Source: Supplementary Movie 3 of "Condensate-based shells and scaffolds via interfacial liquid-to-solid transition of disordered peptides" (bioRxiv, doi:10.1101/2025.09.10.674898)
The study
The authors work with CT45, a synthetic, disordered 45-amino-acid peptide from the C-terminus of a tick salivary glycine-rich protein. They enclose it in microfluidic droplets and study how it behaves at polar-nonpolar interfaces. There are no cells.

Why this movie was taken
It tests the response to a hypertonic trigger. The objects are water-in-oil-in-water double emulsion droplets: an aqueous core (55 µM CT45, one tenth as much TAMRA-labelled CT45, 300 mM Na2HPO4) inside a layer of fluorinated oil (HFE 7500 with 2% surfactant), suspended in 300 mM Na2HPO4 with 1% Tween-20 in a PDMS well. The suspension is mixed with an equal volume of 4 M NaCl solution containing 1% Tween-20. Left panel: bright-field. Right panel: TAMRA-CT45 fluorescence (red), reporting where the labelled peptide is and how much. The printed clock runs from 0 to 51 min. Scale bar 100 µm. The text does not identify the dark clump near the centre of the bright-field panel.

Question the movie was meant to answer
What happens over time to the droplets and to the peptide fluorescence after the hypertonic trigger?

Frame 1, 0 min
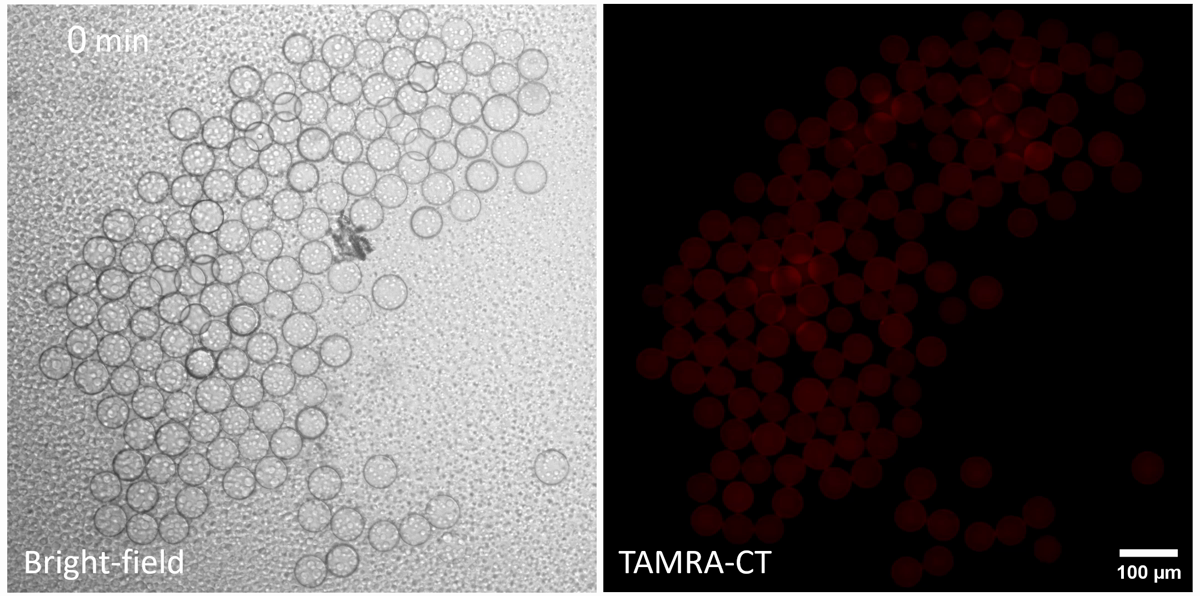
Each droplet is a cell-free, water-filled compartment: a thin fluorinated-oil shell stabilised by surfactant encloses CT45, TAMRA-CT45 and phosphate. CT45 is disordered, so its behaviour depends on concentration, salt and the interfaces it meets. The authors' legend says these cores already carry a thin CT45 coat on the inner face of the oil, formed before the trigger, so the peptide starts in two pools: coat and free lumen. The oil should let water cross while holding back ions and peptide. Before mixing, phosphate is matched on both sides, so there is little osmotic drive. Equal-volume mixing brings the outside to about 2 M NaCl plus 150 mM phosphate, roughly five times the core's ideal osmolarity. Water should then leave. The experiment asks whether shrinkage merely concentrates the peptide or also builds up the coat.

At clock 0 the cores are still swollen, round and intact, about 54 µm across, and TAMRA-CT45 fills nearly all of them as a dim, almost even disc. That evenness does not mean all the peptide is dissolved. Seen in projection, a filled ball should fade more toward its edge, and in the authors' hypotonic movie coats that later crack look just as even at the start. The brighter patches lie where droplets overlap, so they probably reflect summed signal. Two droplets break the pattern: one shows no peptide signal, and one above the dark clump holds only a small faint speck. Bright-field specks also appear inside the peptide-free droplet, so they are not evidence of condensates.

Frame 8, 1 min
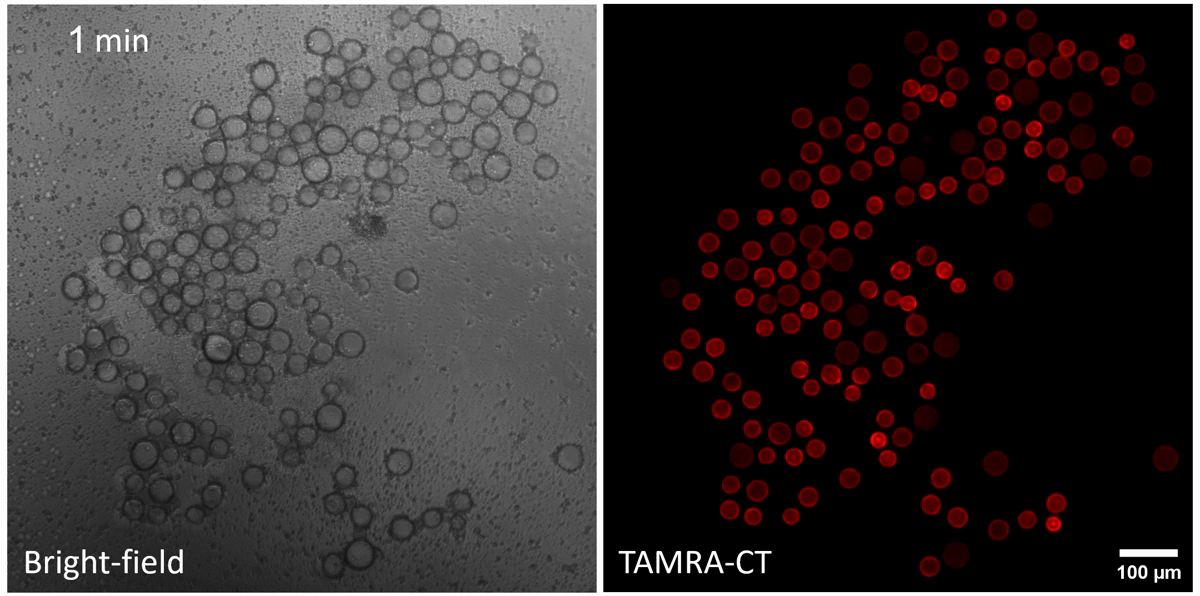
The hypertonic bath has pulled water out of the cores, and much of the loss appears within the first minute. The typical core has gone from about 54 to 36 µm across, a loss of roughly 70% of its volume. The smallest tenth are at or below 30 µm, over 80% lost, which already matches the 32 µm expected for an ideal fivefold osmotic mismatch. Others stay above 40 µm and dim, probably because thicker oil shells or uneven mixing slow water transfer.

TAMRA-CT45 is generally brightest in the smallest droplets, as expected if the oil retains peptide while water leaves. Phosphate should be concentrated alongside it, favouring salting-out. The peptide pattern depends on how far each core has shrunk. The most swollen cores have little rim, intermediate ones have a clear bright rim around a dimmer lumen, and the smallest also have a bright central spot. The rim therefore shows first. It probably marks the CT45 coat at the water–oil interface, which gets denser as its area shrinks and may collect free peptide from the lumen. The spot is harder to read: it could be condensed peptide or an optical effect of a small curved core.

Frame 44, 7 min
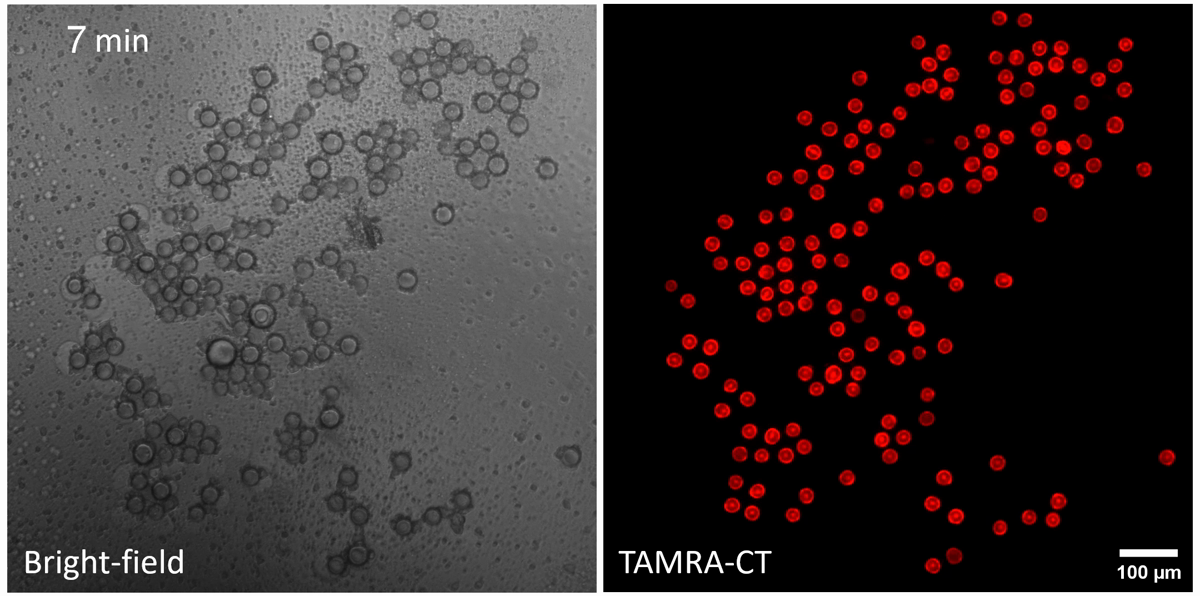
The laggard droplets have now largely caught up, so nearly the whole population is approaching one osmotic endpoint. The swollen, dim cores lose water over the first 3–5 minutes, and by 7 minutes most cores are about 25–28 µm across. That is a seven- to eightfold loss of volume, somewhat beyond the ideal fivefold. Early shrinkers barely change after about 3–4 minutes, so the differences at 1 minute were mainly in rate. One slow, dim core lies inside a droplet whose bright-field outline stays much larger, which supports a thick oil shell as one brake on water. The droplet above the dark clump that holds only a speck of peptide has also contracted strongly, from about 51 to 38 µm in outline since 1 minute, so osmosis alone is enough to shrink a core.

TAMRA-CT45 brightens as each core contracts, showing that peptide is largely retained while water leaves. In the late shrinkers the rim stands out strongly around a dim lumen before any spot appears, and the spot follows once the core is small. This order fits a CT45 coat at the interface that thickens or compacts during shrinkage. Almost every contracted core now has both features, persisting after shrinkage stops. Lensing remains possible for the central spot, although the core in the thickest oil shell has no spot yet, so the spot is not simply a product of oil thickness.

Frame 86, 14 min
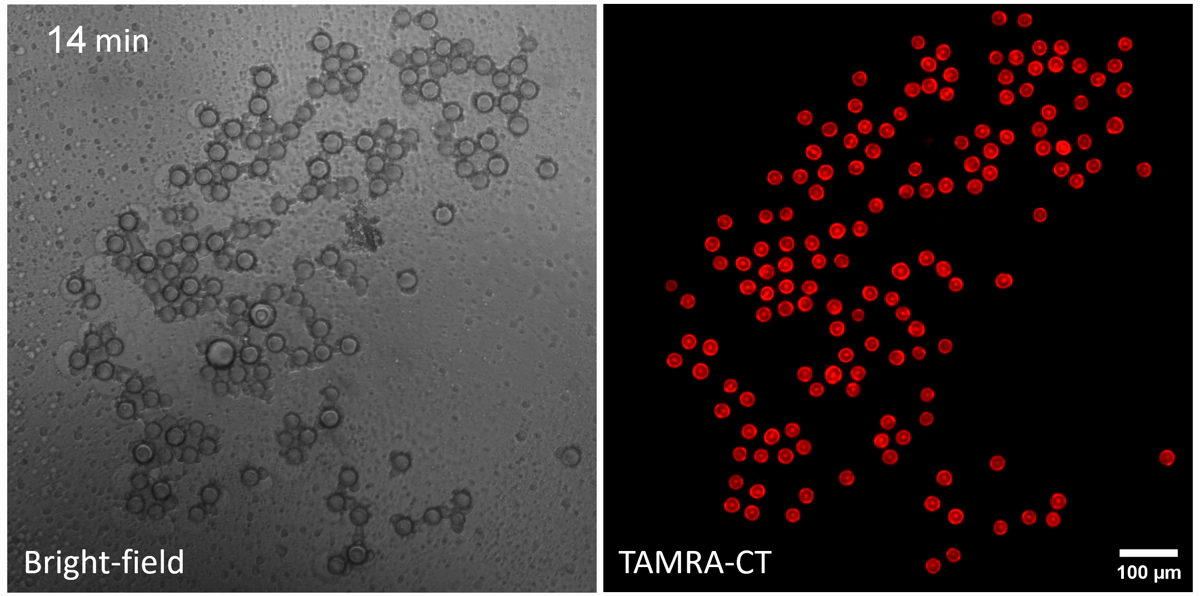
The population has reached an osmotic plateau: most cores keep the same diameter from 7 to 14 minutes, so net water loss has nearly stopped. The remaining movement of water is in a few laggards. The clearest is the thick-shelled droplet near the centre, whose aqueous core contracts from about 26 to 23 µm, almost all of it by 10–11 minutes, while its outer outline barely changes. Its TAMRA-CT45 signal becomes smaller and brighter, which fits water crossing a thicker oil path while peptide stays behind. A few other dim cores catch up by about 9–10 minutes, whereas one small core at the left edge remains dim, probably because it holds less labelled peptide or sits out of focus.

In most settled cores the rim and central spot persist without obvious growth, as a finished CT45 coat would. The thick-shelled core differs: it settles with no central spot but with a bright patch on one part of its rim, so CT45 is unevenly spread over that interface. Average TAMRA brightness falls slightly, by about 3–4%, perhaps from bleaching, so there is no sign of continued peptide concentration.

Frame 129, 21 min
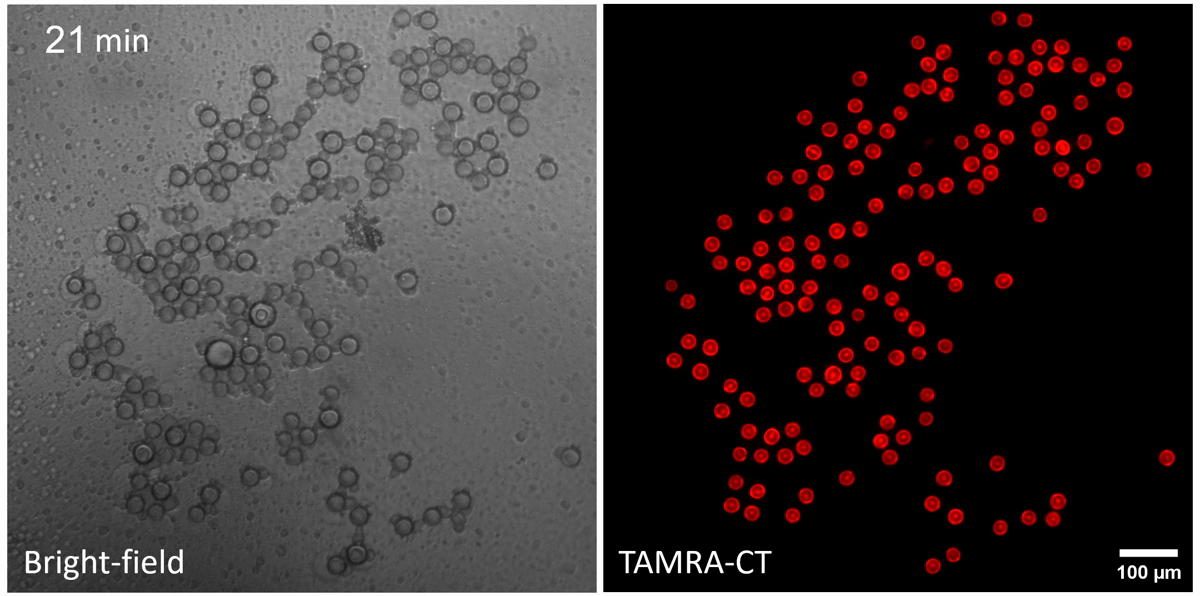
The droplets are now holding at their osmotic endpoint. From 14 to 21 minutes the cores change diameter by less than 2%, and none visibly bursts or fuses. The slight change is toward wider, not narrower, and part of it comes with a single brightness step of about 6% at 21 minutes that looks like an imaging change. The thick-shelled laggard near the centre has also stopped shrinking, so its remaining osmotic drive is probably almost spent. Its larger neighbour has no TAMRA-CT45 signal and also keeps its size. It is probably an oil drop without an aqueous core, which would have no water to lose.

TAMRA-CT45 stays inside the cores while the surrounding bath remains dark, so the oil shells still retain the peptide with no detectable leakage, although the bath is displayed fully black and a faint leak would be hidden. The rim and central spot persist without clear coarsening in most cores. In the thick-shelled core the bright patch has shifted part of the way around the rim. The core is probably turning inside its oil with a patch of CT45 fixed to it, although a patch sliding along the interface would look the same. Either way, a lens effect centred on the core would not travel, so this patch is real peptide structure.

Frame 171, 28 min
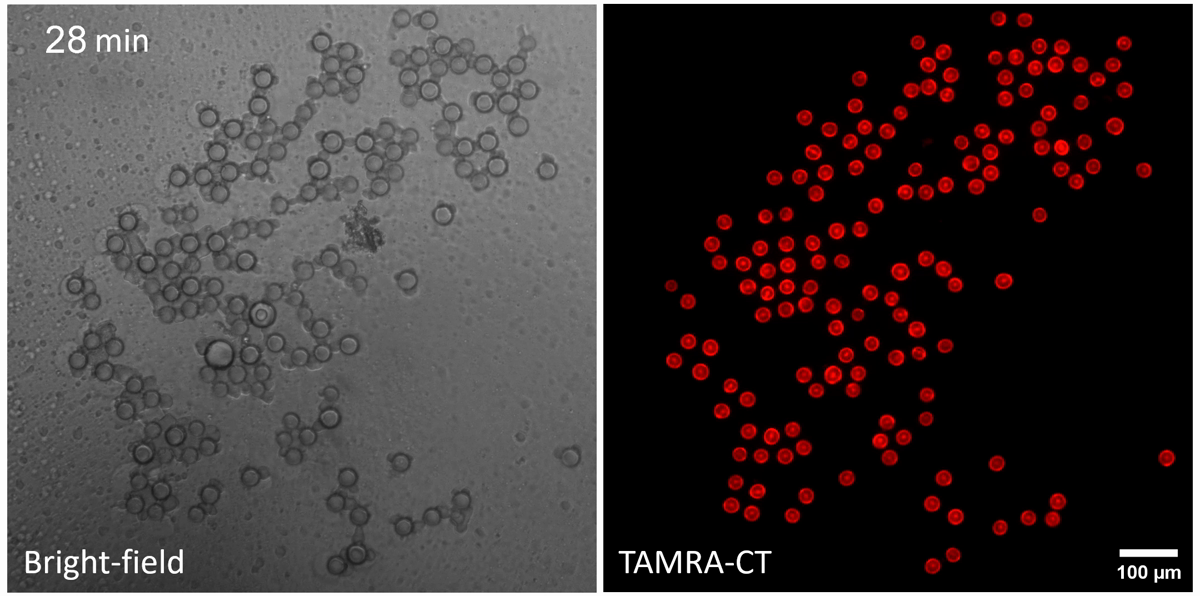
The droplets remain at the osmotic plateau. From 21 to 28 minutes their cores stay within about 1% of the same diameter and keep the same neighbours, with no visible bursting or fusion. Water flux is probably close to balanced in both directions across the oil. TAMRA-CT45 stays inside the cores while the bath stays dark, so the shells still hold the peptide under sustained high salt.

If solutes are fully retained, the seven- to eightfold water loss would put the cores near 400 µM total CT45 and above 2 M phosphate. That is strongly salting-out and probably above the room-temperature solubility of sodium phosphate, yet no crystals are resolved inside the cores. Much of the CT45 is probably in the coat rather than dissolved. A related tick glycine-rich protein condenses in phosphate or NaCl and then ages toward a gel (PMC11794139), so salt-driven hardening of a CT45 layer is plausible here.

The rim and central spot persist without coarsening. TAMRA is about 3% dimmer; with size nearly fixed and no visible leak, bleaching or quenching is likelier than peptide loss.

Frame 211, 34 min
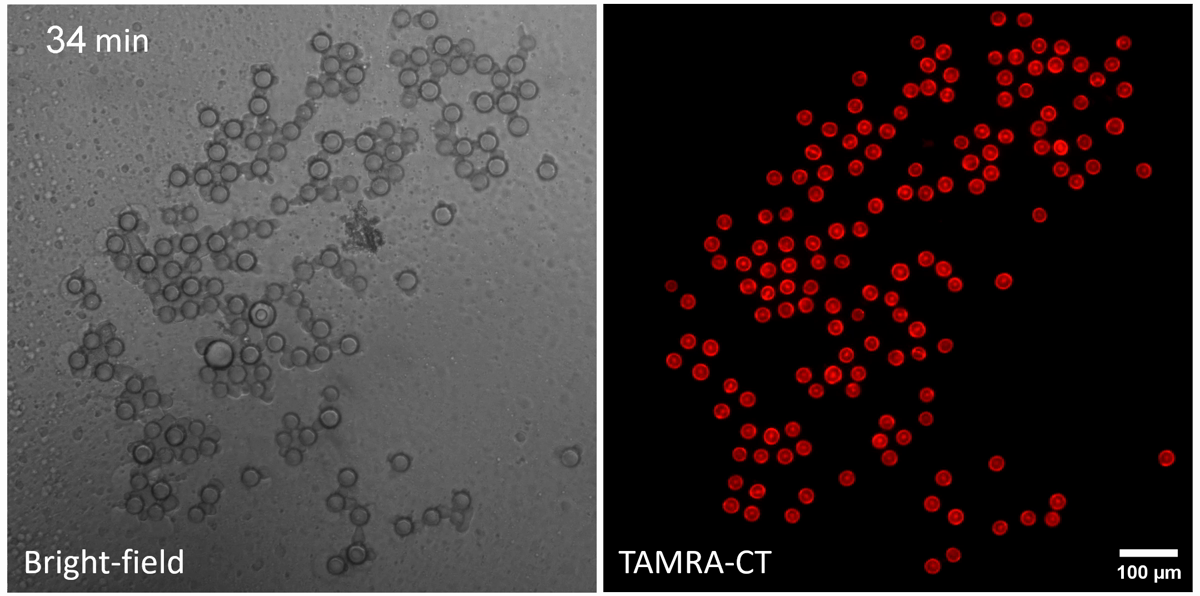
The droplets stay at their osmotic plateau. From 28 to 34 minutes the cores keep their diameters to within about 1% and their neighbours, and none visibly bursts or fuses. Even the thick-shelled droplet shows no further core shrinkage, so it too is probably close to water balance. TAMRA-CT45 remains confined to the cores, with no gain in brightness and no detectable signal in the bath, so the shells still retain the peptide.

Many droplets carry small caps or nubs on their outer surface in bright-field, with no matching TAMRA-CT45 signal. These are probably surplus oil or attached satellite oil drops, since a shrinking core leaves the same oil covering less area. The dark clump also lacks TAMRA signal and was already there before the salt was added, so it is not labelled CT45 that escaped and aggregated.

Most rims and spots are unchanged, but a small core on the inner side of the droplet band shows a bright line crossing it, more distinct now than at 28 minutes. A similar line was visible there at about 4 minutes and then lost from view. It is probably a crease or seam in the CT45 coat that turns in and out of view, which a smooth liquid film would not hold.

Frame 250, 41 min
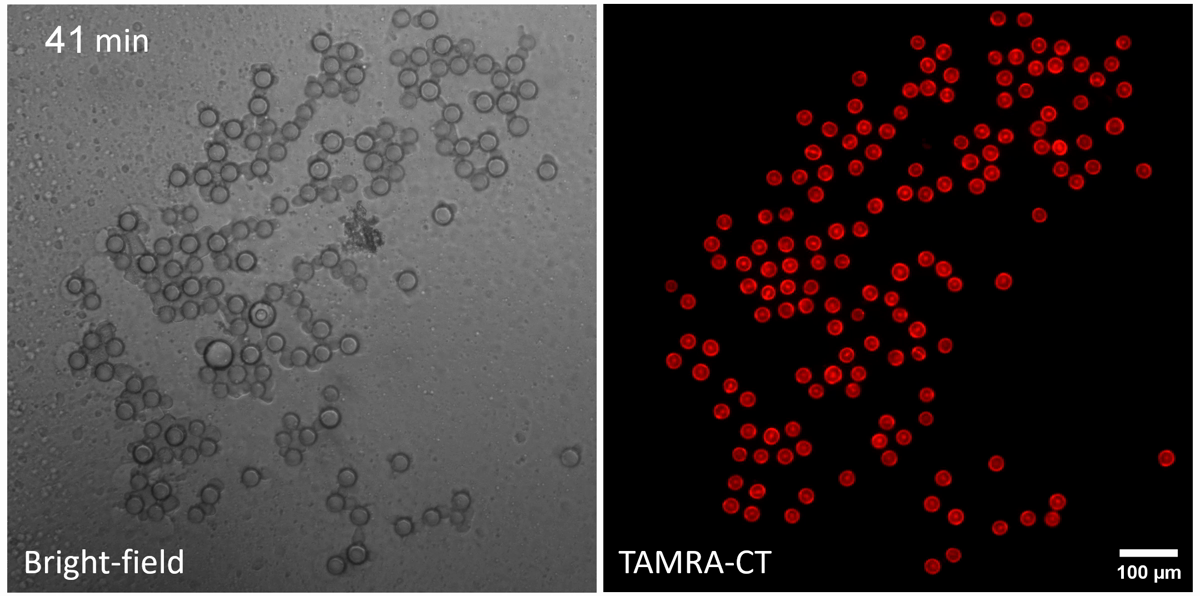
The droplets remain at their osmotic plateau: from 34 to 41 minutes the cores change diameter by only about 1% and keep their neighbours, with no visible bursting or fusion, and the thick-shelled droplet's core stays the same size. Water exchange across the oil is probably close to balanced. TAMRA-CT45 stays confined to the cores and dims by 2–3%. With the bath dark, this is more likely bleaching and slight dilution than leakage.

One droplet above the dark clump has a clear bright-field outline but only a small, irregular speck of TAMRA signal. Unlike the large unlabelled oil drop, it does hold water: its outline was about 57 µm before the trigger and is about 36 µm now. It already lacked a peptide disc at 0 minutes, so salt did not make it leak. Its CT45 was probably lost or clumped earlier, and its contraction shows that shrinkage needs no peptide coat. It also has no rim or central spot.

Fine bright specks look more evident in the bath, without TAMRA signal. They may be tiny oil drops or simply a slight focus change, so they are not evidence of released peptide.

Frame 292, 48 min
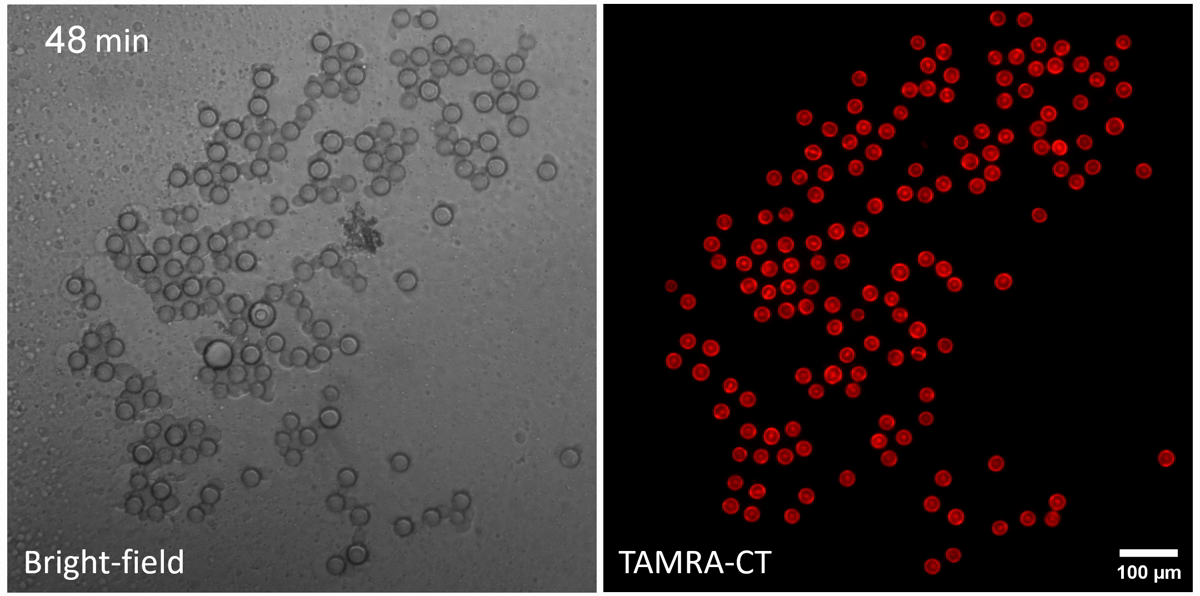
The droplets stay close to their osmotic plateau. From 41 to 48 minutes the cores keep the same neighbours, and none visibly bursts or fuses; their diameters creep up by about 1%, too little for one interval to separate slow water return from focus drift. The small core in the thick-shelled droplet is nearly unchanged. TAMRA-CT45 remains in the cores, dimming by 2–3%, while the bath stays dark, so any peptide leakage is below detection.

Several clusters sit within thin, lobed outlines that carry no TAMRA signal and were already present at 41 minutes. These may be surplus fluorinated oil bridging droplets or spreading on the PDMS, which could help hold neighbours in place. Some of the caps described earlier may belong to the same oil.

Most rims and central spots neither coarsen nor move. The bright patch on the thick-shelled core does move, travelling farther around the rim, and the bright line across the other core becomes a complete bar. Both fit patches and seams carried by a CT45 coat on cores that slowly turn.

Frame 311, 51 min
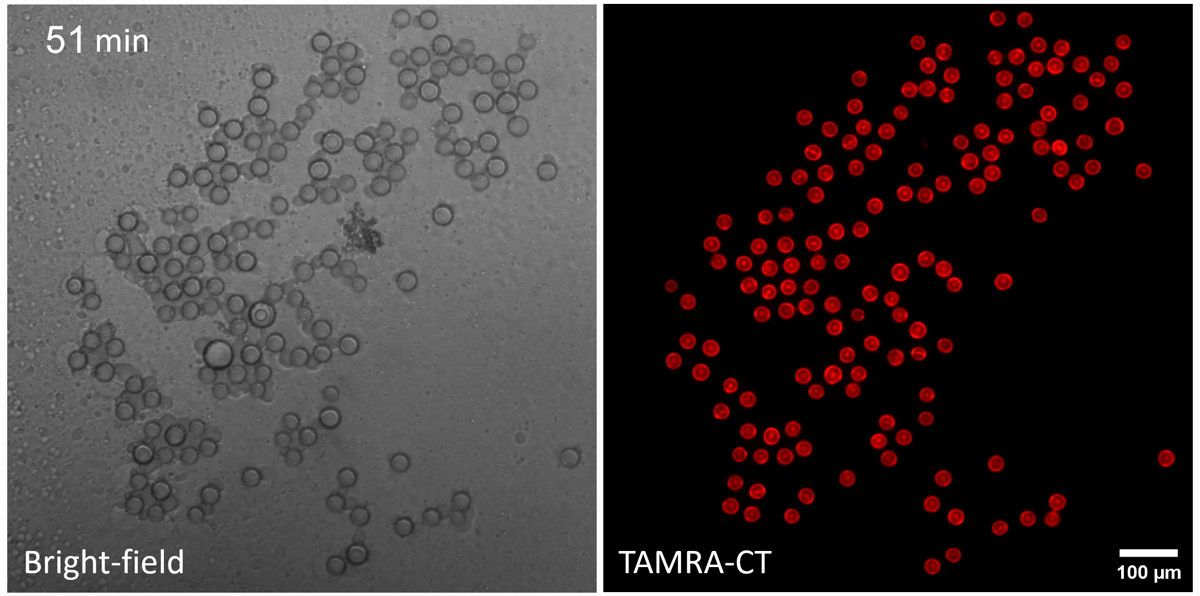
The droplets end the movie still near their osmotic plateau. From 48 to 51 minutes no core visibly changes size, bursts or fuses, and the small core in the thick-shelled droplet is steady too. TAMRA-CT45 stays in the cores at nearly unchanged brightness beside a dark bath, so the oil shells hold the peptide to the end with no detectable leak.

Over the whole record, the response to high salt is fast and then almost static. Water leaves mostly within minutes, at a rate probably set by shell thickness and mixing, and the retained peptide becomes concentrated. After about 8 minutes the cores creep back by about 5% in diameter while their signal fades by about 16%; slow water return, bleaching and focus drift could all contribute.

The bright rim emerges during shrinkage, before the central spot, and fits the CT45 coat becoming denser. In the authors' companion movies, coats given the same 4 M NaCl treatment and then re-swollen have bright rims and split with a single crack, so the rim is a real, solid-like shell. This movie alone shows no cracking. The central spot is less certain, since those re-swollen shells lack one, and droplets holding dye without CT45 would test whether it is optical.

